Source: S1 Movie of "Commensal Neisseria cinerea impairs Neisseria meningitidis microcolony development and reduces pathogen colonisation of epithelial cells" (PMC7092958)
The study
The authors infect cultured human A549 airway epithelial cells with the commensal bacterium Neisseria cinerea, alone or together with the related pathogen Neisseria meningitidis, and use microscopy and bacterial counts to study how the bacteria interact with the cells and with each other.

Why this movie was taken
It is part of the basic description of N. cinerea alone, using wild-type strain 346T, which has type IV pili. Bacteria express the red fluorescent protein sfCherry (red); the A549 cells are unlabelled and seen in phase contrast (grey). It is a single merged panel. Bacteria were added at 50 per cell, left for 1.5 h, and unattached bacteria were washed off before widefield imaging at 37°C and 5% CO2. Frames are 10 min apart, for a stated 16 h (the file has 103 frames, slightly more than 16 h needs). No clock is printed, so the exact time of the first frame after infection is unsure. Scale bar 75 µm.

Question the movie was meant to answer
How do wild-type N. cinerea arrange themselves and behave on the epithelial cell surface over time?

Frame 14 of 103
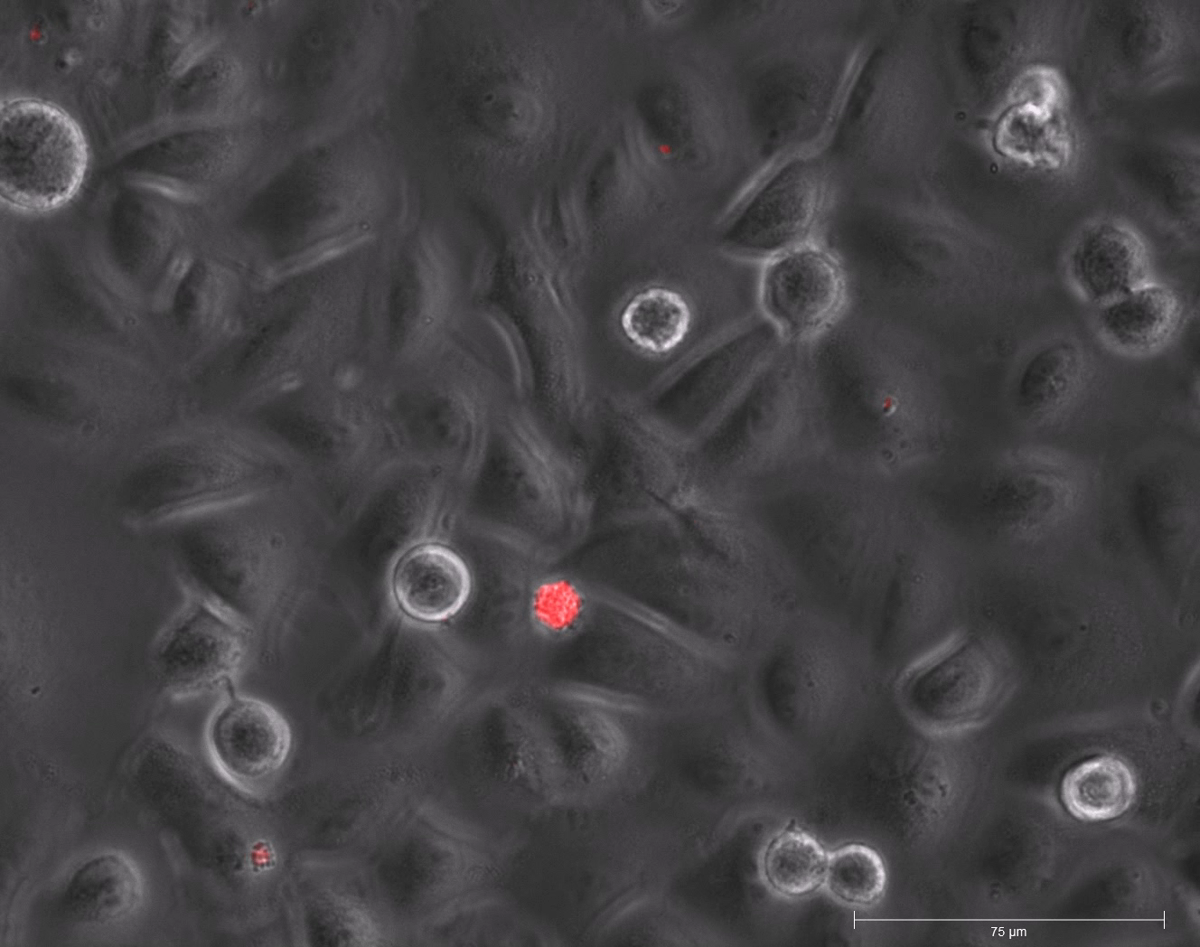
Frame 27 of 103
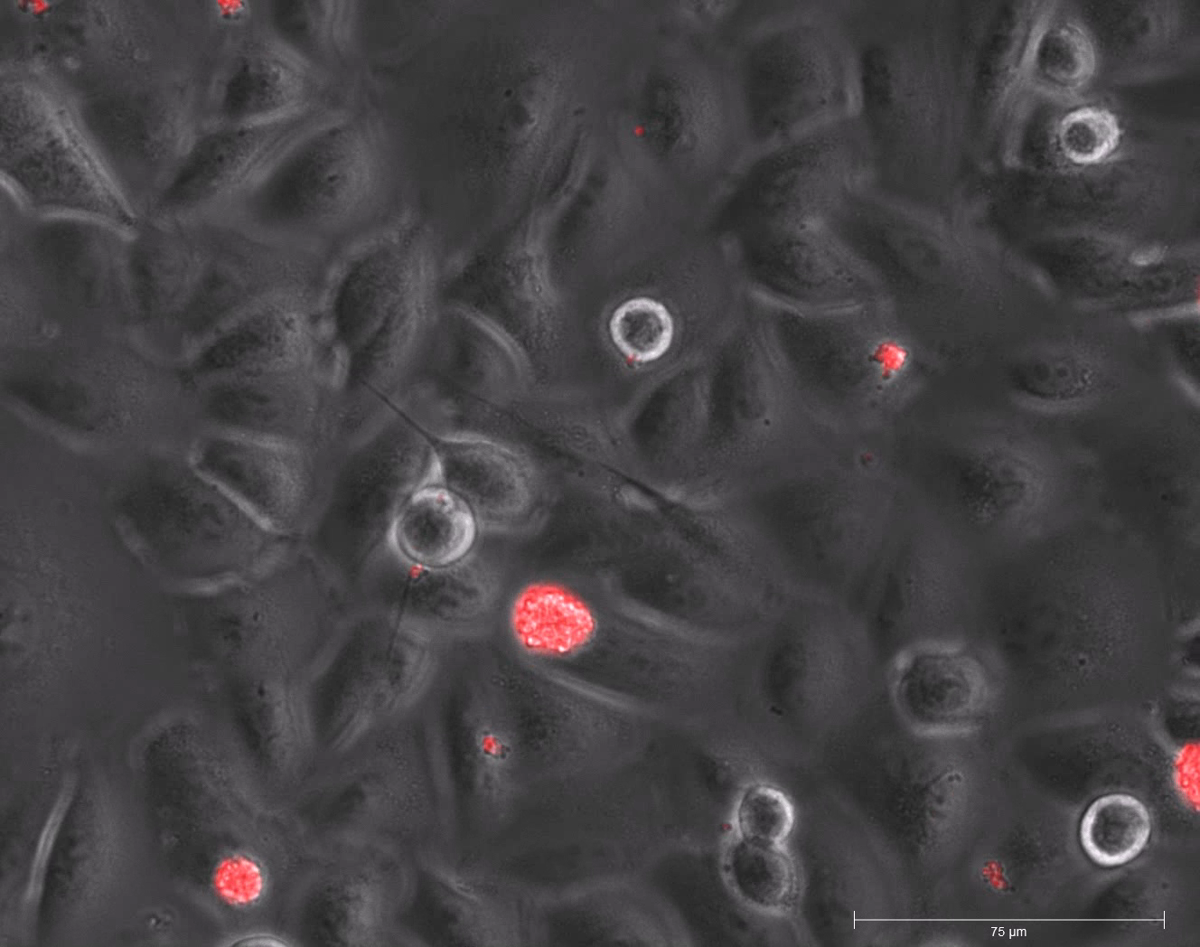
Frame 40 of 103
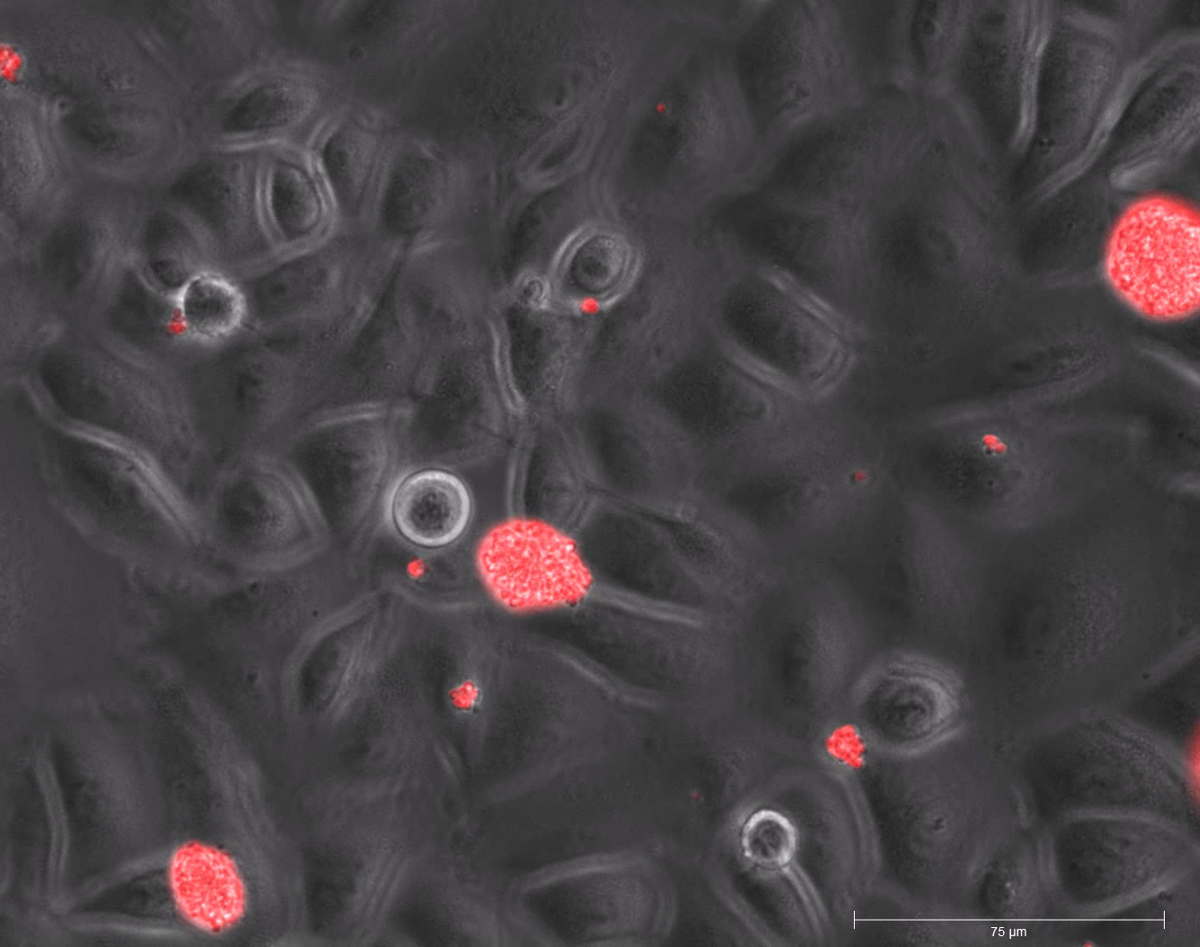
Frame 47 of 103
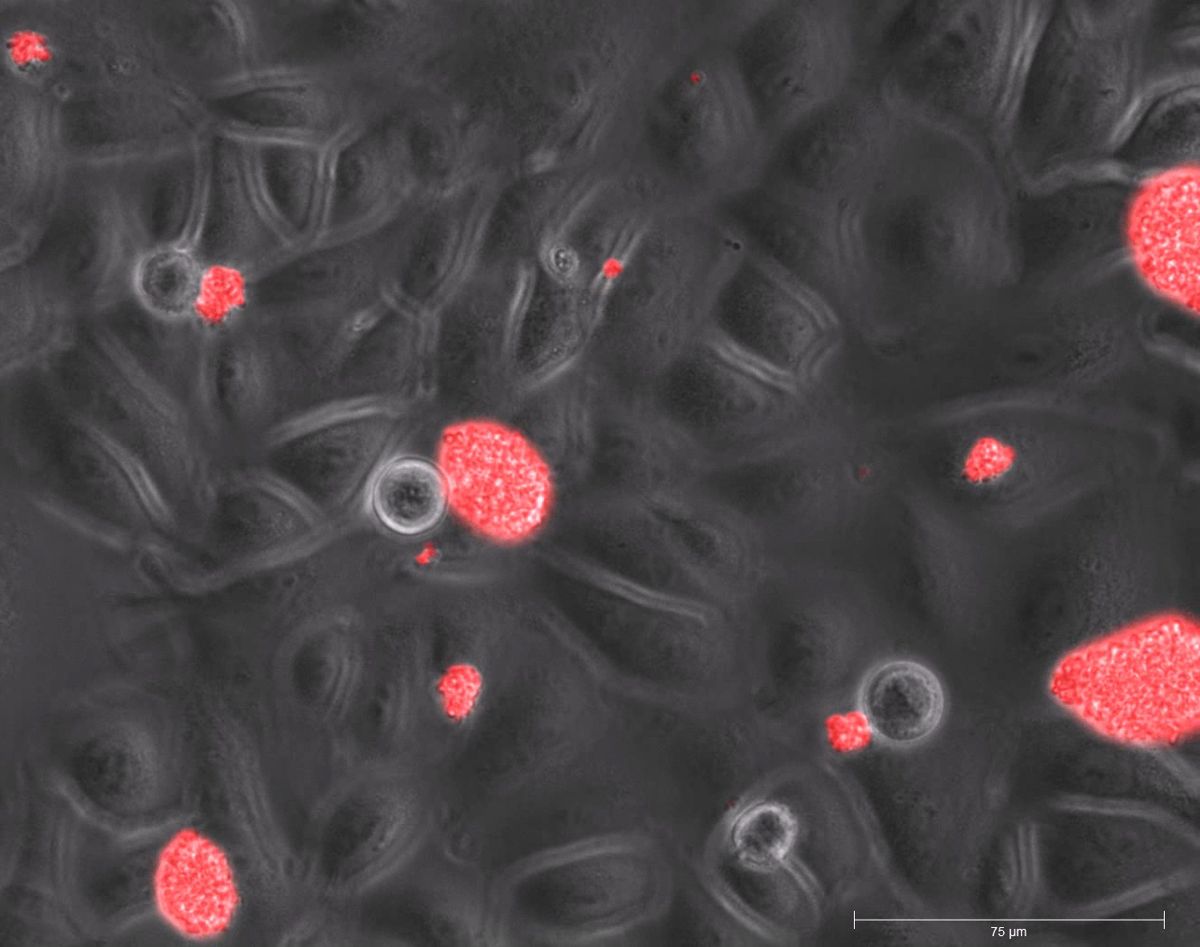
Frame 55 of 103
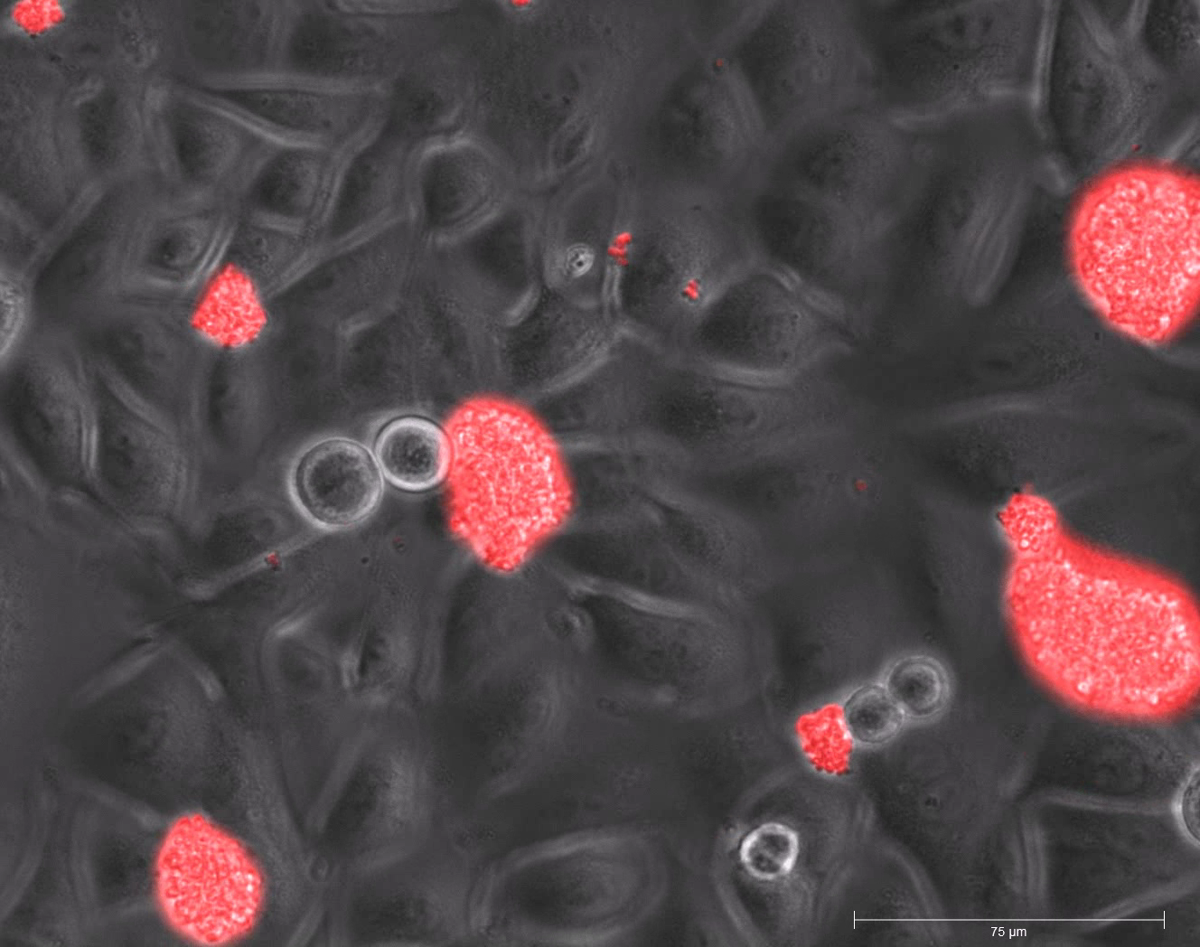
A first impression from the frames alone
A ring-like body visible in phase precedes the non-growing fluorescent spot at the same place. Seen: from about frame 9 to frame 24 a tiny ring or vesicle-like body sits at this spot without visible sfCherry. By frame 27 a dim fluorescent point is at the same place, in frames 30-33 it still appears associated with a small ring, and it stays about the same size until frame 97. Groups elsewhere grow many-fold over this time. Inference: this could be a bacterium held in a host vacuole that does not multiply, a dead or dormant coccus, or a lysosome gaining autofluorescence or scavenged sfCherry. The ring-first sequence makes a vacuole worth testing, because bacteria growing outside should enlarge or be captured.

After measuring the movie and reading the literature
Dark ring later glows red, never grows
In one case only, a tiny ring-like body on or in a cultured human lung cell shows no visible red at first, gains a faint red signal about four hours into the movie and then stays tiny for twelve hours while neighbouring bacterial groups grow many-fold; the movie cannot say whether it is a trapped bacterium or a host compartment.

What cannot be tested comes first. The movie has no outside-only stain, lysosome marker, protection assay, viability dye, raw red channel or uninfected control. Inside or outside, live or dead, and the cause of the red onset are therefore untested. The finding is 1 body in 1 movie, with no fair repeat elsewhere.

What is seen holds up in part. On a flat cell at the right of the field, a phase-dark ring 3-3.5 um wide can be followed from frame 2. It travels about 15 um with the cell edge between frames 6 and 24, so it does not stay in one place. Its summed red is zero to frame 23, starts in frame 24 and reaches about 3,500 over 80-90 minutes. It then stays small to frame 97 (area by fifths 100, 146, 155, 137, 138 px), while the same tracker sees other groups grow from 29 to 735 and 26 to 288 px. Gain and global focus do not explain the onset. A large aggregate covers the spot from frame 98.

How special is it? Of 498 small dark tracks, 467 never turned red and 3 were flagged as turning red. Two of the three fail by eye: one is a red spot arriving in one step, the other is granules next to a spot already red. That leaves the target alone.

Several results speak against the vacuole story. The ring blurs in frames 19-23; a lenient detector joins it across the onset but a stricter one breaks it there. The red background is clipped, and 85 of 93 isolated coccus-size blobs show no red, so a dim bacterium can look like an empty ring. A second spot is red from frame 1 and does not grow either. A third loses its red while a faint dark body stays.

My judgement is one or a few held, non-growing bacteria (about 45%), a host lysosomal or debris body gaining red (35%), a handoff to another coccus (17%), or a display effect (3%).

S3 is hidden by a GFP lawn, S2 has no red bacteria, S4 and S6 have no phase image, and S5 was not viewed. The paper does not mention such a spot in the text read or in Fig 4, the figure of this experiment. The nearest opened work is gonococcus in epithelial autolysosomes. What remains new is one unmarked N. cinerea-infected example, a lead rather than a result.

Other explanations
(1) Host endolysosomal or debris body gaining sfCherry from dead bacteria or vesicles, or autofluorescence (about 35%). For: ring 3-3.5 um wide, gradual onset, plateau, dark neighbours riding on the same cell edge. Against: 467 of 498 dark tracks never turn red and only 1 does so in place. That rarity fits no general host-body process, but many of those tracks may be granules or texture. Untested without markers or uninfected cells.
(2) Handoff (about 17%): the ring was lost in frames 19-23 and a dim coccus arrived near it. For: blur, 10 min sampling, strict tracker breaks there. Against: a dark body in each of frames 22-24, lenient tracker joins 7-65, and red builds over eight or more frames, unlike the one-step arrival of the third spot.
(3) Display, gain, global focus or compression (about 3%): colony brightness steady, second spot moves the other way, red lasts 74 frames. Local focus on this one body is not excluded as the shape of the ramp.

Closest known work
Nearest, opened in passages: PMC6388937. N. gonorrhoeae inside epithelial cells lies in LC3/LAMP1-positive compartments and autophagy kills early invaders. Same: Neisseria in an epithelial compartment. Differs: a pathogen, with markers and killing measured. What is left as new: only a single, unmarked, ring-then-red, non-growing body with a commensal species.
PMC12748263 (opened in passages): review of meningococcal internalisation and vacuole escape; N. cinerea only as a competitor.
PMC12099076 (opened in passages): other commensal Neisseria block P. gingivalis invasion; their own fate in cells is not described in the passages read.
Not opened, abstracts only: PMC9765609 (P. aeruginosa persisting in epithelial vacuoles); PMC7015872 and PMC4972321 (vesicle uptake by host cells).
No paper on N. cinerea held intracellularly was found in the searches made.

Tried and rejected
Gain change and global focus: rejected. Drift as the cause of motion: corrected by phase correlation, about 15 um of travel remains. Other in-place onsets: four small red tracks are free or attached cocci; two further automatic flags are a one-step red arrival and granules beside the second spot. S3 candidates: cocci among GFP bacteria. First dark-body detector failed its positive control; the relaxed one found the target in 70 or 85 of 96 frames. The second spot was lost at frame 32 by the first follower and picked up again by hand at (643,111), so its identity across that one jump is likely, not certain.

